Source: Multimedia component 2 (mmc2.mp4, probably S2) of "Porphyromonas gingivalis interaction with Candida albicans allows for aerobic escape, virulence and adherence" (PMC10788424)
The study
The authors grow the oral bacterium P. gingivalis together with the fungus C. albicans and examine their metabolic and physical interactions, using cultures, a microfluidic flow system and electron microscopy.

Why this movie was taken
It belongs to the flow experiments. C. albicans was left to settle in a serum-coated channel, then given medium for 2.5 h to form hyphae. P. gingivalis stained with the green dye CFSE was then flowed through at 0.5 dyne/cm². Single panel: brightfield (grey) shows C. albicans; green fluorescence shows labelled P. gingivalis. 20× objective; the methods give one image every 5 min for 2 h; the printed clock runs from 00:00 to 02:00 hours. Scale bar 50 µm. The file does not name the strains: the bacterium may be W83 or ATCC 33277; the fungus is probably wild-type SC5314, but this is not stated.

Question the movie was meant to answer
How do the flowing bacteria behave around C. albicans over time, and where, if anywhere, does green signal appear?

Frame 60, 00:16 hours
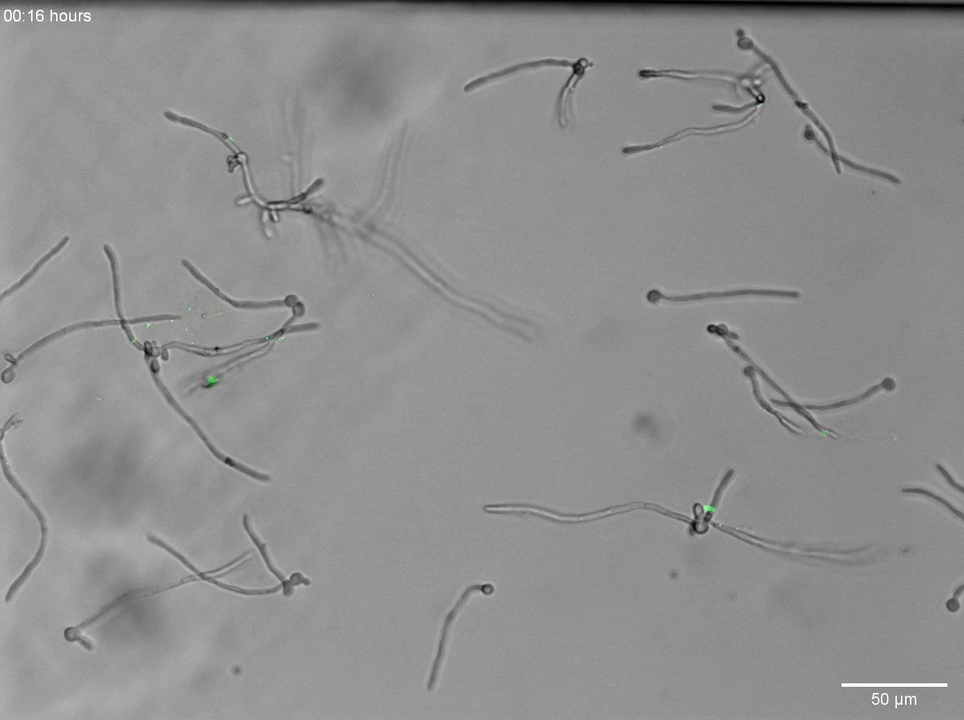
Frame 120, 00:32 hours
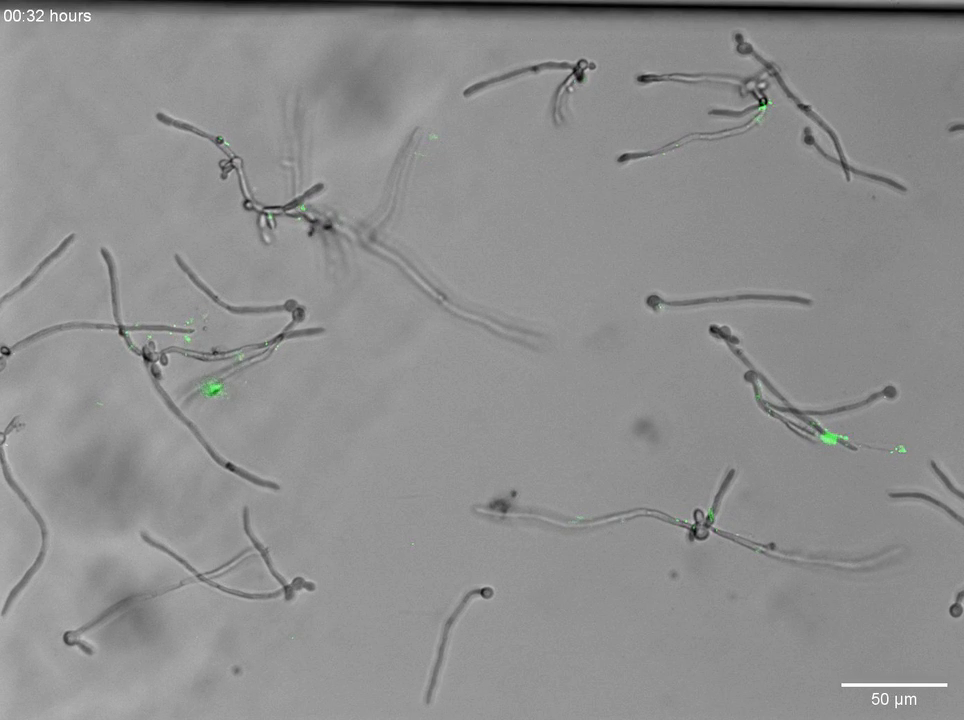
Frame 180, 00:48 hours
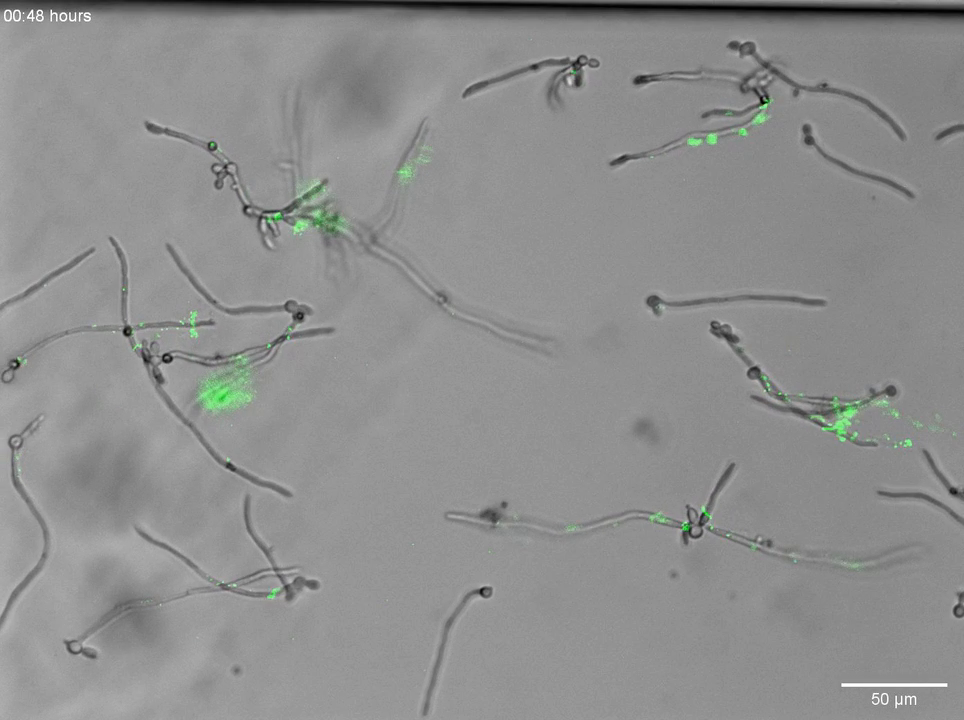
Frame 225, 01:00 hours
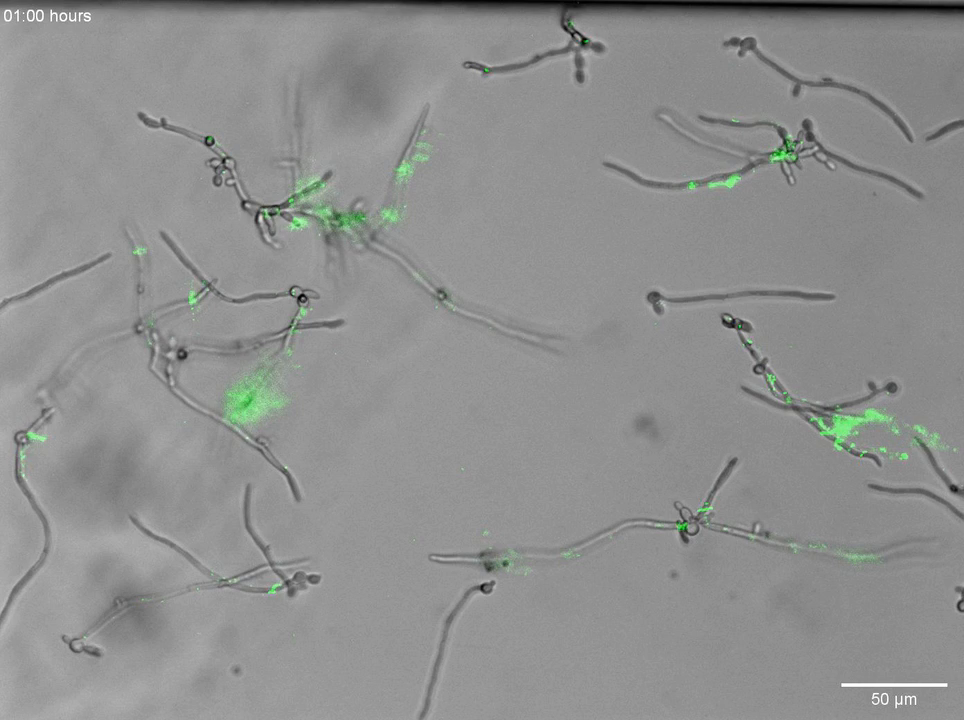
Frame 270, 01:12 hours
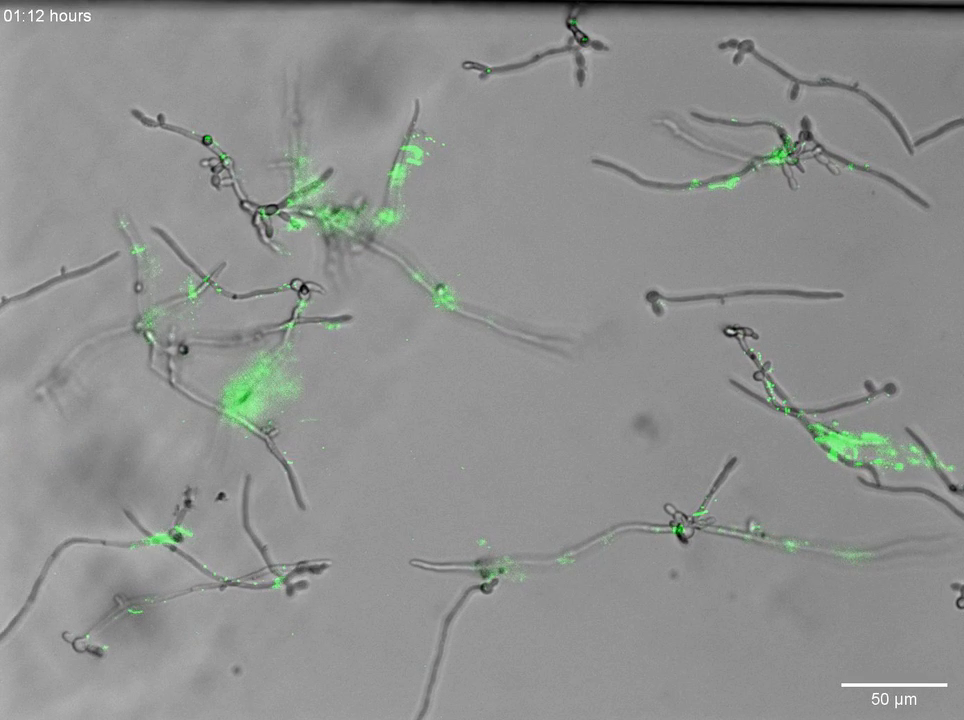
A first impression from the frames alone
Unlabelled threads precede the bacteria and become the line of a labelled streamer. Seen: faint threads trail about 30–40 µm from the converging tips by 00:02. CFSE appears on the same line only from about 00:14, a cluster sits at the far end by 00:30, and labelled strands later occupy this region. Known: flow can draw polymer or DNA into streamers that catch particles, usually studied as products of bacterial biofilm. Inference: here the first strand may be fungal (wall mannan, glucan, released DNA) or serum protein pulled off the floor, so the fungus would extend its capture range beyond its own wall. Unlabelled bacterial material that arrived early is not excluded.

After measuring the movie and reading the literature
A faint thread later carries labelled bacteria
At one pair of fungal filaments, thin colourless threads appear within two minutes of the first image and green-labelled bacteria sit on them about a quarter of an hour later; where the threads came from was not tested, but material drifting in with the flow is more likely than a fungal product.

The origin of the threads could not be tested: there is no bacteria-free run, no stain and no image of the arrival. What follows rests on one event, at 1 of 13 filament ends in this movie and 0 of 8 in the other.

The observation holds. At 00:00 the fluid beyond two converging Candida hyphae is as blank as background. At 00:02 at least two very thin colourless threads trail about 30 µm past the right tip and reach back to the left one. No green exists anywhere in those two images. Green appears on the hyphal wall at 00:14 and on the thread at 00:18. Two details change: a colourless spot loads the far end from 00:04, and the wide labelled web is mostly a second set of strands arriving at 00:42.

The threads are unlikely to be hyphae: too thin, whole within two minutes, and shifting sideways. During that interval the left tip moved about 7 µm downstream while 13 other patches hardly moved. Something drifting in the stream that snagged and pulled would explain this. So, less well, would a raised tip that settled and brought an existing thread into focus; one focal plane cannot separate them. Colourless material does land nearby: a dark clump at 00:04 becomes green by 00:08, and in the other movie labelled clumps are present at 00:02. Against this, particle counts here do not show bacteria in the stream at 00:02, and the thread nearly fades at 00:14-00:16. Because green display starts at exactly zero, "colourless" does not mean free of bacteria.

The wider idea, that the fungus extends its capture range with its own material, is not supported. The other 20 ends lack such threads, and the wall of the same two hyphae gains green earlier and about four to seven times more than the thread (80 against 20 px at 00:18, 372 against 72 at 00:40; a check, not length-matched). The fungal origin of this single thread remains possible but unlikely.

The paper reports adherence and clustering only; Figs 3 and 4, which show the flow experiment, and Fig. 5 show no identified thread. The nearest known result is bacterial flocs snagging on posts and stretching into streamers within seconds; Candida nanofibrils seen by electron microscopy are the nearest fungal result. What is left is one instance of a known kind on a living hypha.

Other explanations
1. Fungal or serum material drawn from wall or floor (about 12%). For: starts at tips, precedes green. Against: absent at 00:00 after 2.5 h of growth at the same nominal shear; absent at 12 of 13 ends here and 8 of 8 in the other movie.
2. Dim or unlabelled P. gingivalis material. This is a version of the flow-borne explanation, roughly half of its 60%, not an addition. For: green is exactly zero everywhere in the first two images, so the display is clipped; a colourless clump turned green in 4 min. Against: no row of cells resolved at first.
3. Thread already attached at 00:00 but above focus, seen when the raised left tip came down (about 22%). For: left tip blurred at 00:00 and moved by 00:02. Against: right tip little changed (r 0.96), thread region as blank as background. A single focal plane cannot settle it.
4. Thin out-of-focus hypha (about 3%). Against: much thinner, appears within 2 min, shifts sideways.
5. Focus or compression artefact (about 3%). For: faint, near noise at 00:14-00:16. Against: present in successive independent images and absent at the other ends.

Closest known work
Nearest: PMC4538384 (passages opened). Preformed P. fluorescens flocs stick to micropillars, shear into streamers within seconds, and gain mass. Same: sudden thread at an obstacle, later loading. Left as new: one instance on a living Candida hypha with P. gingivalis, and colourless before green; the origin is unproven.
PMC4997318 (passages): the same streamers, studied for failure.
PMC10710452 (passages): DNA essential in bacterial streamers; no fungus.
PMC6797559 (passages): C. albicans hyphae form adhesive nanofibrils with S. gordonii, SEM at 18 h. Closest to the fungal reading; differs in scale, time, partner and no live flow imaging.
PMC5915736 (opened; no match for flow, fibril, strand, extracellular DNA): InlJ-Als3 coadhesion.
PMC7798453 (abstract only): bacterial matrix needed to colonise hyphae.

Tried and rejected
Dating bacterial arrival by transient particles: main movie 6, 8, 4, 2 in the first four images, uninformative; other movie 2, 7, 15. First ridge threshold failed because null boxes held hyphae and it missed a visible thread; a check still has one such contaminated blank box, so only medians and each end's own 00:00 value are used. Scan for other threads: none in 12 other ends here or 8 in mmc3; boxes are 45 x 26 px, so shorter or off-line threads could be missed. A faint line at the (315,330) end at 00:06 was considered; SD unchanged (0.74 to 0.72), not counted. Thread as a better trap than the wall: not supported, green reaches the wall first and stays about 4-7 times more abundant there (not length-matched). Specks near (210,315) come with a new hypha and some are green at once. The first call failed on a missing module.

